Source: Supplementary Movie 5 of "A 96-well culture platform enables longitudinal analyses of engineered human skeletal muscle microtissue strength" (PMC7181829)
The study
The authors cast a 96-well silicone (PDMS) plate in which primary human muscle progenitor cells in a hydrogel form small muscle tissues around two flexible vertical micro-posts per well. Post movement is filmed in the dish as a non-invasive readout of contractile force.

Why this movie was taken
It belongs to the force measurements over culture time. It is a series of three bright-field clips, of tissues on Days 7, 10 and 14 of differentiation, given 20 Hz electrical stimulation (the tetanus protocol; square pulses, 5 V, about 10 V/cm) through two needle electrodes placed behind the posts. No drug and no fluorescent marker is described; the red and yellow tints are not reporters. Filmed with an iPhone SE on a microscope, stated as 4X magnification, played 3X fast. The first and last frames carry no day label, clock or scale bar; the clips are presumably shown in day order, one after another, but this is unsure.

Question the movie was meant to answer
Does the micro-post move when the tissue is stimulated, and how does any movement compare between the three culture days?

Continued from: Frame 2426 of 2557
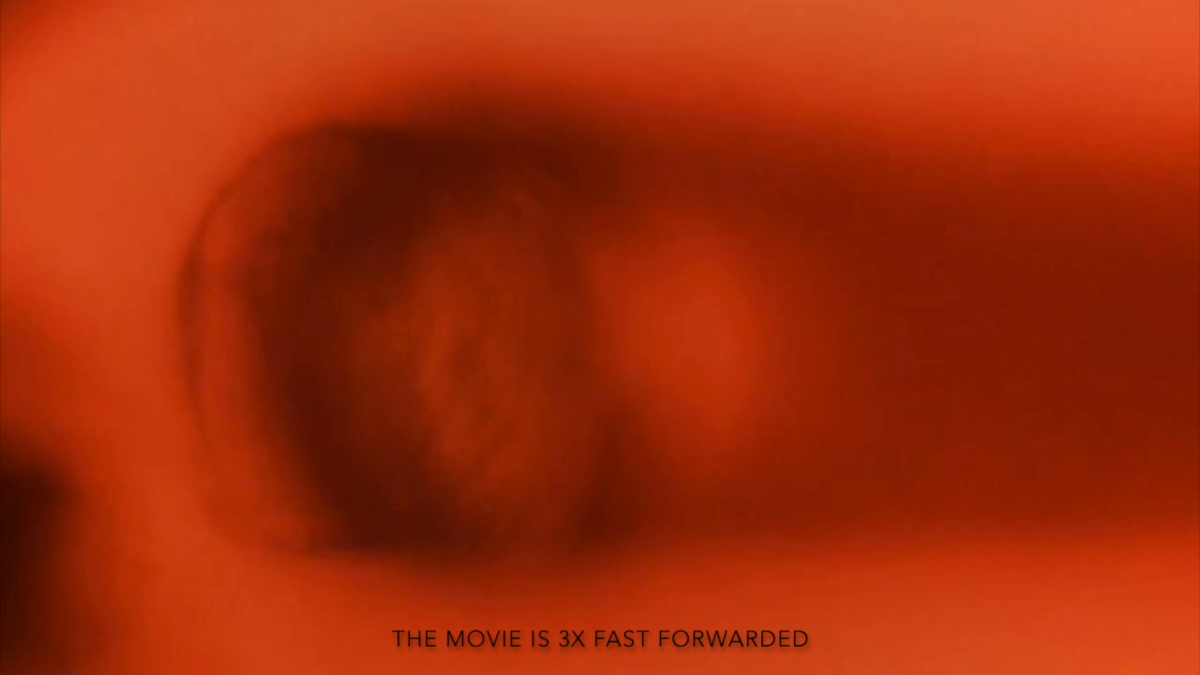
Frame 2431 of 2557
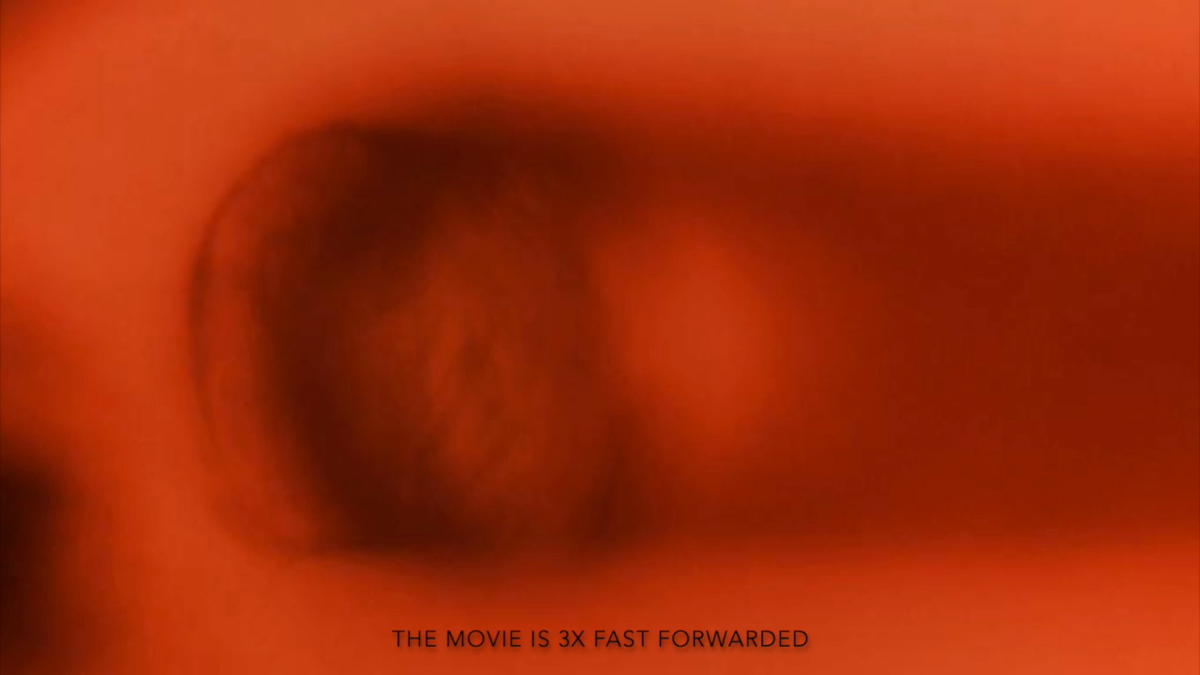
The Day 14 muscle's fifth pull, barely begun at the last view, now loads the post quickly. In five frames the post moves from close to rest to more than half of its recent travel toward the presumed partner post, and the rim, dark band and grainy face go together. The separate dark body shows no matching shift, so the post is again bending locally.

The fast onset again fits many myotubes being depolarised together, with calcium release letting myosin load the post. This pull follows the fourth by about 120 frames rather than 105 to 110. The slightly uneven spacing suggests trains triggered by hand, and weakens timing a little as evidence against spontaneous contraction, although the sustained shape of the pulls still favours stimulation.

The muscle remains excitable after four contractions. Whether the slightly longer rest has restored any of the lost travel cannot be judged until this pull peaks.

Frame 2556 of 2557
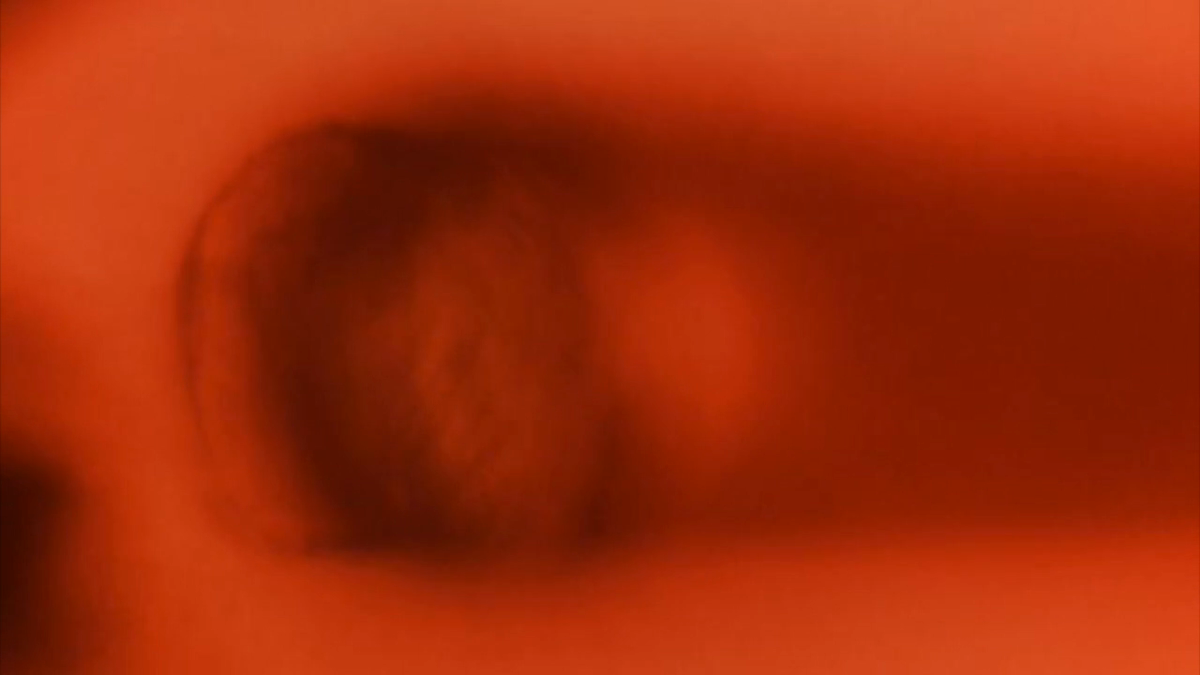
The Day 14 muscle completes its fifth pull and relaxes, ending the record at rest. The post climbs to about 4.0 percent of its width near frame 2456, is half relaxed by about frame 2476, and then settles close to its starting place. The separate dark body shows no matching cycle. A fast onset, slower climb and gradual return again fit summed calcium release, followed by calcium reuptake, cross-bridge detachment and elastic recoil of the post.

The slightly longer rest did not restore the lost travel: the five pulls fell by about one fifth in all. Response and recovery persist, so this is at most mild fatigue, and a weakening field or a yielding anchor could also explain it.

Across the movie, the post moves at every age, and more with each. The first pull is about 0.8 percent of post width on Day 7, 4.0 on Day 10 and 5.1 on Day 14. This fits contractile maturation, mostly between Days 7 and 10. One clip per age cannot exclude tissue-to-tissue variation, and without a force calibration and the tissue's height on the post, bending is only a guide to force.

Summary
Engineered human myotubes pull on two flexible posts. Each stimulus pulse should depolarise the membrane and release calcium, letting myosin pull on actin. At 20 Hz the twitches should sum, bending the posts until calcium is taken back up and post elasticity re-extends the tissue.

- Day 7 (title before 361, muscle 361–1016): the round-ended, grainy-faced body, most likely the post, makes five tiny pulls toward its presumed partner, beginning near 451, 556, 671, 791 and 891. They shrink from about 0.8 to 0.4 percent of the post's width.
- Day 10 (title at 1026–1126, muscle 1141–1796): five clear pulls begin near 1211, 1306, 1431, 1546 and 1671, falling from about 4.0 to 3.2 percent.
- Day 14 (title at 1811–1911, muscle from just after the title to 2556): five pulls begin near 1976, 2081, 2191, 2301 and 2421, falling from about 5.1 to 4.0 percent. The last ends at rest.

At every age the post rises fast, climbs slowly while held, and returns more gradually to near its starting place. Calcium, voltage and sarcomeres were not imaged, so this mechanism comes from other work.

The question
The post moves at all three ages, and more with age. Relative to post width, the first pull on Day 10 is about five times that on Day 7, and the first on Day 14 about a quarter larger than on Day 10. On each day the post moves while the structures behind it stay nearly in place, so this is local bending; compare 441 with 481, 1201 with 1241, and 1961 with 2016. The Day 7 movement is so small that it is easily missed by eye. The increase fits maturation; in other human engineered muscles, calcium transients and tetanic force grow with time in culture (PMC4337710). One clip per age cannot exclude tissue-to-tissue variation. Focus differs between clips, the stimulus is not marked, and there is no force calibration, so the ranking is of bending and only a guide to force.

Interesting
1. Travel fades over five pulls at every age (451–926, 1211–1711, 1976–2456). It falls by nearly half on Day 7 but only by about one fifth on Days 10 and 14. Calcium release or excitation may tire more in the youngest tissue. The fade is sure, its cause unsure; a weakening field or a yielding anchor could contribute. Test: record calcium and field strength with post position while varying the rest between trains.

2. Rapid rise, slow climb, slower return (for example 1211–1290, 2191–2275). Roughly 60 to 80 percent of each Day 10 and Day 14 pull develops within ten frames of rest, and relaxation takes longer than onset. Later pulses may add force as calcium accumulates and elastic slack is taken up, and post viscoelasticity could also contribute. The shape is sure, its cause unsure. Test: record calcium and post position at high speed with pulse timing, and measure post creep without tissue.

3. Curved strands beside the Day 10 dark band stay put as the post moves (1141–1796). They may be slack cells or matrix at the end of the well, outside the load path. The stillness is fairly sure, their identity unsure. Test: stain for myosin, actin and collagen, then map strain with embedded beads across focal depths.

